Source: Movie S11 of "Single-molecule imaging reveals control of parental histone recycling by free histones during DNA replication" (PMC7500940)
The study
The authors image single DNA molecules replicating in cell-free, nucleus-free Xenopus laevis egg extracts, to see what happens to parental histones and to replication forks when they meet. Lambda DNA (48.5 kbp) carrying sparse fluorescent nucleosomes is stretched to about 70% of full length and tethered by both ends in a microfluidic flow cell. It is licensed in one extract (HSS), then replication is started with a second (NPE); p27Kip is added later to limit new origin firing.

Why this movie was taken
It is one chosen example of a fork-nucleosome encounter, matching Fig. 3D. Yellow: histone H4 labelled with Alexa Fluor 647 (H4-E63C). Red: Fen1-KikGR, a fluorescent protein that decorates replication bubbles (newly replicated DNA). Unlabelled DNA and native 'dark' nucleosomes are not seen. Single merged panel, TIRF microscopy, about 1 min between frames, covering 10-46 min of the replication reaction. Scale bar 2 µm.

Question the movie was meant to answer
When the edge of a replication bubble reaches a labelled nucleosome, what happens to the histone signal and to the bubble edge?

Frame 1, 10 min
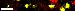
A single lambda DNA, held at both ends, carries a few nucleosomes marked through histone H4, with unlabelled DNA and native nucleosomes between them. In HSS, MCM2-7 double hexamers are loaded as licensed origins. NPE then supplies the kinases and firing factors that convert them into pairs of CMG helicases, which travel apart and leave a growing bubble of daughter DNA. Fen1 normally processes Okazaki fragments and binds PCNA, so Fen1-KikGR reports replicated DNA, and the bubble's edge approximates the fork. A fork must strip the histones from the parental duplex in its path. Those histones may then be handed to daughter DNA behind the fork, lost to the extract, or pushed ahead, and the fork itself may slow or stall. The experiment tests these outcomes at one encounter.

At 10 min the template looks largely unreplicated: discrete H4 foci of unequal brightness are scattered along it, and no Fen1-KikGR tract extends between them. The brighter foci probably hold several labelled histones or unresolved neighbouring nucleosomes. A compact Fen1-KikGR patch lies beside one elongated H4 focus, but it is off the line of foci. It could be an early bubble on mobile DNA, a neighbouring molecule or adsorbed protein, so I would not yet call it an encounter.

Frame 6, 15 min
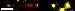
An origin has probably fired beside the second H4 focus along the molecule. Weak Fen1-KikGR signal gathers around this focus at 12 min and is a clear tract by 13 min, roughly 1.3 µm long before allowing for optical blur. It fades at 14 min and returns in the same place at 15 min. Replicated DNA cannot revert, so the dip probably reflects Fen1 turnover or detection.

The H4 focus in this stretch dims by 11 min, is a small remnant at 12 min and is no longer distinct by 13 min, while neighbouring foci remain. This timing suggests a newly fired fork stripped the histones and they were lost rather than kept on daughter DNA. However, the dimming starts before a clear bubble appears, so bleaching or earlier dissociation is possible.

The bubble edge now lies just short of the next H4 focus, whose small shifts could be DNA motion. The off-line Fen1 patch seen at 10 min had gone by 11 min, so it was probably not a bubble on this molecule.

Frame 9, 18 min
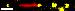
The origin's two forks are moving apart, and the one heading toward the next H4 focus has now reached it. The Fen1-KikGR tract lengthens from about 1.4 µm at 15 min to roughly 3 µm at 18 min, advancing at both ends as expected of sister CMG helicases leaving one origin. At this stretch 1 µm is about 4 kbp, so each fork covers very roughly 1 kbp/min, though uneven Fen1 loading blurs the edges.

The H4 focus holds its place through 17 min while the bubble edge closes in. At 18 min the two signals touch and partly overlap, and the histones are still there, so contact has not evicted them at once. The focus now sits about 0.3 µm farther along, in the fork's direction, more than its neighbours shift. The fork may be pushing histones ahead, but one frame cannot exclude DNA slack or Fen1 signal bleeding into the focus. Retention on daughter DNA would leave H4 inside the bubble, which is not yet seen.

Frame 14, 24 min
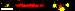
The fork has passed the nucleosome, and its labelled histones are gone. The H4 focus touching the bubble edge at 18 min is missing by 20 min, when Fen1-KikGR already covers its position, and it does not return through 24 min. No distinct H4 focus appears ahead of the fork or inside the bubble, so the histones were most likely evicted. Pushing, suggested at 18 min, was at most brief. Faint pale patches near the leading edge are too weak and variable to count as retained histone.

The flanking H4 foci on unreplicated DNA persist, arguing against general bleaching, though bleaching of this focus by chance remains possible. Chaperones probably took up the stripped histones, and unlabelled histones in the extract may have replaced them on daughter DNA.

The fork was not permanently blocked: both bubble ends advance, unevenly, from a total of about 3 to 4.8 µm. Each fork averages roughly 0.6 kbp/min, apparently slower than before contact, but the noisy edges cannot establish a pause.

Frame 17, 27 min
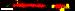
A second origin has probably fired on unreplicated DNA ahead of the first bubble, between two H4 foci. A faint Fen1-KikGR patch there at 24 min becomes a short tract by 25 min, persists, and is bright and about 2 µm long at 27 min. p27Kip limits new firing, so this origin may have fired earlier and only now gathered enough Fen1 to see.

The new bubble's edge facing the first bubble meets its nearest H4 focus at 27 min. The focus is still present and has not moved since 26 min, so contact has neither evicted nor pushed it at once. It did shift about 0.3 µm toward the first bubble between 24 and 26 min, while a gap still separated it from the new tract and the focus on the other side barely moved. Movement without visible contact points to DNA slack being redistributed as the new bubble forms, so later shifts in this direction need not mean that a fork is pushing histones.

The first bubble grows from roughly 4.7 to 5.4 µm, leaving about 1 µm before this focus. The H4 focus beyond its other end flickers and is nearly gone at 27 min without fork contact, so a brief loss of a dim focus alone cannot be read as eviction.

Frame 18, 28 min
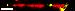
The second origin's forks make no measurable progress in this minute; what changes is the position of the DNA around them. Its Fen1-KikGR tract stays about 2 µm long but shifts roughly 0.25 µm toward the first bubble. The H4 focus between the two bubbles moves about 0.35 µm the same way, and so do the other flanking focus and the first bubble's facing edge, by about 0.2 µm, while the off-line H4 signal stays put. Shared motion, including a focus moving back toward its oncoming fork, is best explained by DNA slack. The fork may add a little pushing to the focus it touches, which moves farthest, but one frame cannot show that.

That focus stays at the fork's edge instead of being overrun, and it is smaller, so it may have lost some histones or simply flickered.

The other flanking H4 focus, now nearly touching the opposite fork, dims sharply but has not gone. This could be partial eviction beginning on contact, but one frame cannot separate that from flicker. The brighter off-line H4 signal persists, so the whole field has not dimmed.

A small H4 spot beyond the first bubble's far end is distinct again, so its near-loss at 27 min was probably a detection dip, not bleaching. The first bubble shows no clear growth.

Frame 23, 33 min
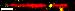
The second origin's two forks now meet different fates. The outward fork passes its H4 focus: the focus is still distinct at 29 min, but by 30 min it is gone and Fen1-KikGR covers its site. No H4 focus reappears inside or ahead of the bubble, so these histones were probably evicted. That edge then barely advances through 33 min, perhaps because the fork has slowed or is near the tether.

The opposite fork appears stalled against the H4 focus between the bubbles. Focus and edge stay together within about 0.1 µm. The focus is as bright or brighter than at 28 min, so I withdraw the suggestion that it was losing histones. It may hold clustered histones that resist removal, though trapped torsion between converging forks could also contribute.

The first bubble grows from about 5.2 to 6.4 µm, mostly at its far end, narrowing the gap to this focus to roughly 0.7 µm. The far-end fork reaches the small H4 spot, bright at 32 min and nearly gone at 33 min; given its earlier flicker, eviction is unconfirmed.

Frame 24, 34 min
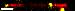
Fen1-KikGR has largely left or escaped detection along roughly 3.7 µm of the first bubble, although this DNA stays replicated. A bright tract at 33 min has only a faint trace at 34 min, while about 2.6 µm remains visible toward the far end. The molecule probably did not break, because the H4 foci flanking this bubble stay in place rather than recoiling. The loss is local: Fen1 at the first bubble's far end and on the second bubble as a whole is almost unchanged, which argues against a general detection failure. Fen1 may be released as Okazaki fragments mature and PCNA is unloaded, or the middle of the molecule, held less firmly than its tethered ends, may have left the TIRF field.

The small H4 spot is distinct again at the first bubble's far-end edge, so its near-loss at 33 min was flicker, not eviction. The large H4 focus between the bubbles also persists, without clear movement along the DNA. Fen1 on the second bubble is a little weaker beside it, but that bubble's edge has not moved, so its fork still appears stalled there.

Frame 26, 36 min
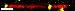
The first bubble's replicated DNA again carries Fen1-KikGR along nearly its whole length. A weak signal returns across the depleted stretch at 35 min, and by 36 min an uneven but almost continuous tract of about 6 µm has recovered. The loss I noted at 34 min was therefore temporary: it reflected Fen1 exchange, DNA moving within the TIRF field or a detection dip, not lasting release as Okazaki fragments matured.

The forks have made no clear progress. The first bubble ends beside the small H4 spot at its far end and about 0.6 µm short of the large H4 focus, close to its 33 min limits. The second bubble's Fen1 again reaches nearly to that focus, whose histones persist, consistent with a continuing stall.

Both H4 foci shift about 0.25-0.3 µm the same way between 35 and 36 min, keeping roughly 7 µm between them. This is probably DNA slack or drift, not histones being pushed along the DNA.

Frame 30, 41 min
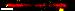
The large H4 cluster between the two bubbles has probably been evicted after a long stall of the fork beside it. Through 39 min it holds its place and stays bright, with Fen1-KikGR reaching it from the second bubble and ending just short of it on the first bubble's side. It then shrinks and dims at 40 min and is gone at 41 min, when faint, patchy Fen1-KikGR extends across its site and nearly joins the bubbles. Loss over two frames after roughly 13 min of apparent stalling fits several histones coming off quickly once the DNA beneath them is unwound. Which fork did this is not shown: neither bubble edge visibly advances on the cluster between 36 and 39 min, so arrival of the first bubble's fork from the opposite side is only a guess. No displaced focus appears nearby, which argues against pushing or local transfer to daughter DNA.

The off-line H4 signal stays bright, so imaging did not fail generally, but a single blank frame still allows flicker or bleaching. Fork merging is likewise unproven.

The first bubble's far-end fork is behaving differently. Its edge has stayed beside the small H4 spot since about 33 min without passing it, and the spot flickers but is neither lost nor carried along, so this fork too looks stalled, or else close to the tether.

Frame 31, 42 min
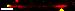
The large H4 cluster between the bubbles is still missing, which strengthens the case that its histones were evicted after the stall. They are undetected for a second frame, while the small H4 spot at the first bubble's far end is bright again and the off-line H4 signal persists, so H4 detection has not failed overall.

Fen1-KikGR has again become faint over roughly 3.5 µm of the first bubble, leaving clearer signal toward its far end and on the second bubble. This DNA remains replicated, and nearly the same stretch dimmed at 34 min and then recovered. The repeat probably reflects Fen1 exchange, or mid-molecule DNA drifting out of the TIRF field while DNA nearer the tethers stays in it. Drift could hide histones too, but the cluster stayed visible during the earlier dip. The faint signal leaves fork merging unresolved.

The small H4 spot still sits at the first bubble's edge, so that fork shows no sign of having passed it. The new Fen1 spot off the DNA line is probably adsorbed protein.

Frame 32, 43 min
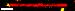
The two bubbles have most likely merged, so their converging forks have replicated the DNA where the large H4 cluster sat. Fen1-KikGR now forms one essentially continuous tract of about 9.5 µm, roughly 40 kbp, from the small far-end H4 spot to the second bubble's outer edge. It crosses the former gap without a clear break, though optical blur could hide a short unreplicated stretch.

No distinct H4 focus has returned at the cluster's site. With Fen1 strong here, DNA drifting out of the TIRF field no longer explains the absence, so eviction is better supported than retention on daughter DNA. Faint H4-like tints along the tract are too weak to count.

The first bubble's dim stretch brightens within a minute, far faster than forks could copy about 15 kbp. It must reflect Fen1 rebinding or restored detection, not new synthesis.

The small H4 spot persists at the far edge, so that fork still has not visibly passed it.

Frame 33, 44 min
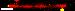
The replicated DNA has made no clear further progress; what changed is how much Fen1-KikGR it shows. The nearly continuous tract at 43 min is patchier at 44 min, with a narrow dip inside the first bubble and a broader faint stretch over the former gap between the bubbles. Replicated DNA cannot revert, and the first bubble has dimmed and recovered before, so this probably reflects Fen1 exchange or DNA moving within the TIRF field. The weak signal over the junction does make the merger less secure than the 43 min frame suggested.

The large H4 cluster has not returned. A tiny, faint H4-like speck lies near its former site but slightly off the DNA line, too weak to count as retained histone.

The far-end fork still has not passed the small H4 spot, which remains at its edge, compact but weaker than a minute ago, as in its earlier flickers. The tract's outer limits are almost unchanged. With the edge arrested beside a static H4 signal for over ten minutes, the fork is probably stalled by these histones, though a nearby tether would look the same.

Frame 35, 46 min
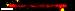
The far-end fork ends the movie as it has stood since about 33 min, arrested beside the small H4 spot, whose histones are neither evicted, carried ahead nor taken into the bubble. This lasting contact between a still bubble edge and a still nucleosome is what fork stalling should look like. A dim spot can therefore accompany a stop as long as that at the brighter cluster, perhaps because dark nucleosomes lie with it. However, Fen1-KikGR already spans about 9.5 µm, or roughly 40 kbp of the 48.5 kbp, so this fork may also be near the tether. The spot's last shift, about 0.15 µm outward, is too small to mean pushing.

What changes along the replicated DNA is Fen1 signal: at 45 min the first bubble's middle is bright and the second bubble weak, and at 46 min this reverses. Because DNA near the second bubble's outer end can also dim, mid-molecule drift, which I favoured at 42 min, cannot be the only cause; Fen1 exchange or uneven detection probably contributes.

At 46 min a faint Fen1-KikGR tract crosses the former gap, modestly supporting bubble merger. The large H4 cluster remains absent five minutes after its loss, so eviction after a prolonged stall is still the best reading there.

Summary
In the extract, licensed MCM2-7 origins are converted into pairs of CMG helicases, which move apart and leave daughter DNA that Fen1-KikGR decorates. At 10 min the tethered DNA carried several H4 foci and no clear bubble. A first origin fired at about 12-13 min, near an H4 focus that disappeared as the tract formed. One of its forks met the next focus at 18 min, which was gone by 20 min. A second bubble appeared at 24-25 min. Its outward fork passed a focus at 29-30 min. Its inward fork met the large H4 cluster at about 27 min and stayed beside it, making little or no progress. The cluster vanished at 40-41 min, and the bubbles probably merged by 43 min. The first origin's other fork reached a small H4 spot near the far end at about 33 min and stopped there, with the spot still present at 46 min. By then about 9.5 µm, roughly 40 kbp, was replicated.

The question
The movie shows two kinds of outcome. Forks stalled at two sites: the far-end edge stood within about 0.1 µm beside a static H4 spot from 33 to 46 min, and the second bubble's inward edge stood beside the large cluster from about 29 to 39 min, before that cluster was probably evicted at 40-41 min. Elsewhere labelled histones were most likely evicted soon after contact: foci vanished within one or two frames (18-20 and 29-30 min), with Fen1-KikGR then covering their sites. This fits reports that eviction, transfer, sliding and stalling all occur in this extract, with eviction commonest (PMC8056035). No convincing H4 signal remained inside a bubble, so transfer to daughter DNA is not supported. Pushing is unresolved: the cluster moved about 0.5 µm along the inward fork's path at 27-29 min, but it had already moved about as far that way between 23 and 26 min, before contact, so DNA slack is a real alternative. The far-end stall could also be a fork close to the tether, since only about 1.5 µm of DNA should lie beyond the two outer edges together. Bleaching and patchy Fen1 also limit certainty.

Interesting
1. Fen1-KikGR repeatedly faded and recovered over several micrometres of replicated DNA (34-36 and 42-43 min). At 34 min the second bubble and the far end kept their signal, so the loss was local. Fen1 may exchange in bursts with PCNA, or the DNA may leave the TIRF field. The fading is clear but its cause is not. Imaging Fen1 together with labelled PCNA and a DNA dye would separate these.

2. The large cluster held a fork for over ten minutes and then went within two, while a dimmer spot kept the far-end fork waiting to the end. Label brightness therefore does not predict the outcome. Dark nucleosomes, trapped torsion or an unseen fork arriving from the other side may decide it; neither bubble edge visibly approached the cluster before its loss. My confidence is low to moderate. Comparing foci met by one or two forks, with topoisomerase activity varied, dark nucleosomes reduced and the tethers marked, would test this.

3. The H4 focus near the first origin faded at 11-12 min, before a clear bubble formed. Origin firing may remove nearby histones early, or small bubbles may be undetectable. My confidence is low, since bleaching fits too. Repeating this with CDK or DDK inhibited, and with labelled CMG, would show whether the loss needs firing.

